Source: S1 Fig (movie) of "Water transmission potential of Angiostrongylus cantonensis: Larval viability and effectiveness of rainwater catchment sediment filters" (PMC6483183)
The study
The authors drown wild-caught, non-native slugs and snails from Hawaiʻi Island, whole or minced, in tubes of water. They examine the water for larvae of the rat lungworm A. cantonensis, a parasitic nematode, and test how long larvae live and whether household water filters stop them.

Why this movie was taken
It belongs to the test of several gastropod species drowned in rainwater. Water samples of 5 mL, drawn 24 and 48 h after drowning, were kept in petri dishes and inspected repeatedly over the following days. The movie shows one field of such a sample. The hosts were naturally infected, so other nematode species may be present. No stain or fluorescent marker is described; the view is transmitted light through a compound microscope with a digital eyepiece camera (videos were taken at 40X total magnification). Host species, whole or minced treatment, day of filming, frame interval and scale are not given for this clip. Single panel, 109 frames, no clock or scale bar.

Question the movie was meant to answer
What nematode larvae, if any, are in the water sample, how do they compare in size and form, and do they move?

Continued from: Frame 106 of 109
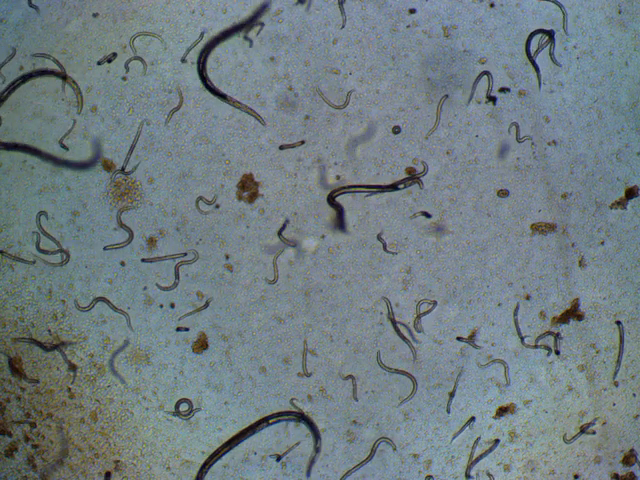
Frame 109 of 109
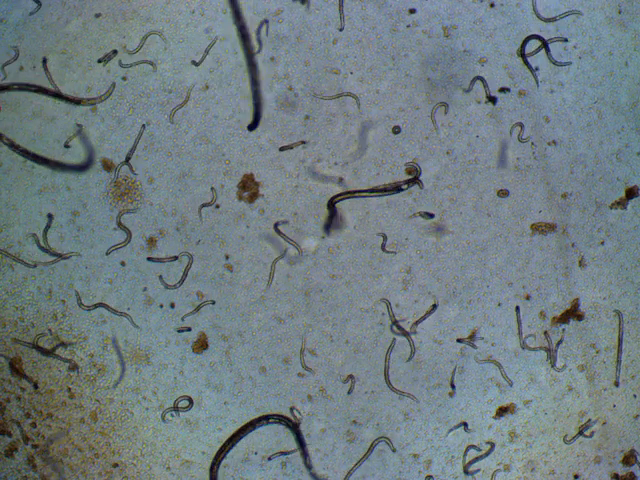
The worms are still reversing and releasing bends as the movie ends. The top worm first slides its tip slightly forward along the C, then straightens in one step. Its inner-side muscles have probably relaxed as the opposite band pulled. The same tip goes from pale and tapered to dark and blunt, so it has probably turned in depth.

At the left edge, the upper large worm passes from arch through a shallow S to an upturned J, while the lower one keeps its blurred hook, as expected of two animals moving on their own. The lower-edge worm narrows its arch and swings its tip outward; the central hairpin mostly holds. Among small worms, one trough flips into an arch and the spiral loosens into a figure-eight loop.

This sample thus holds many living nematodes of distinctly different sizes, but identifying *A. cantonensis* would need detailed anatomy or DNA.

Correction: tip bluntness, like tone, depends on tilt, so frame 90's head evidence is weak.

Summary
Each nematode is a pressurised tube in a flexible cuticle; muscle bands along opposite sides probably shorten in turn to bend it. A drowned slug or snail can release such worms into water, but some here may be free-living.

From frame 1, dozens of small worms surround a few much larger ones. By frame 7 many bend actively while the debris stays put, so muscle drives the motion. Small worms coil, uncoil and reverse their curves throughout, mostly with little net travel. The central large worm holds a hook around frames 39–57, unrolls by 64 and bends again by 73; later rod and hairpin shapes (79–109) partly reflect tilt in depth. The lower-edge large worm reverses from arch to trough by 34, again by 57 and again by 84. Another large worm shows its tip at the top by 53, and a second one joins the left-edge worm from 85. The zigzag worm bends early, lies almost still over about frames 43–69, then bends again. Bending continues to frame 109. Movement rises and falls together across the field, so the frames are probably unevenly spaced; sudden or shared changes need no coordination, and speeds cannot be given.

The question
Partly answered. The sample clearly contains many nematodes, and most visibly move: frames 1–14 show this, and frames 45, 81, 97 and 109 show continually changed postures. Most are small; five are large (central, lower-edge, top and two at the left edge, all present in frame 100), and the upper-right one is intermediate. Frames 81–90 are best, because both tapered ends of the lower-edge worm are visible and it is nearly three times as long as a small worm lying straight; tilt cannot explain that gap. Third-stage *A. cantonensis* differ far less among themselves, about 420–525 µm (PMC3748073, where the unit is misprinted), so small and large worms cannot both be that stage. Form is only partly resolved: all are slender and many taper, but apparent tip shape and tone change with orientation. Without a scale, stained anatomy or DNA, the movie cannot say whether any are *A. cantonensis*, which stages they are, or whether all are larvae. It does not show infectivity.

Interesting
1. Long pauses interrupt bending. The zigzag worm bends through about frame 40, barely moves until 69, then bends again; the central worm also pauses and resumes. Worms may alternate rest and activity, so brief checks would undercount survivors. I am confident of the pauses but not their cause. Timed tracking, touch stimulation and a viability dye would test this.

2. Some worms keep one end beside debris while the rest bends, notably below the granular clump (frames 28–109), although the end shifts at 53. This could be adhesion, chance or feeding on bacteria, which would suggest free-living species. Confidence is low. High-magnification views of the mouth, fluorescent bacteria and DNA barcoding could separate these.

3. In the top large worm, a bend shifts away from the visible tip across frames 102–106 with little lasting advance. This could be a locomotor wave that gains little grip in open water. I am moderately sure of the wave, less of its purpose. Timed filming in water and in gel, with the head identified, would test it.

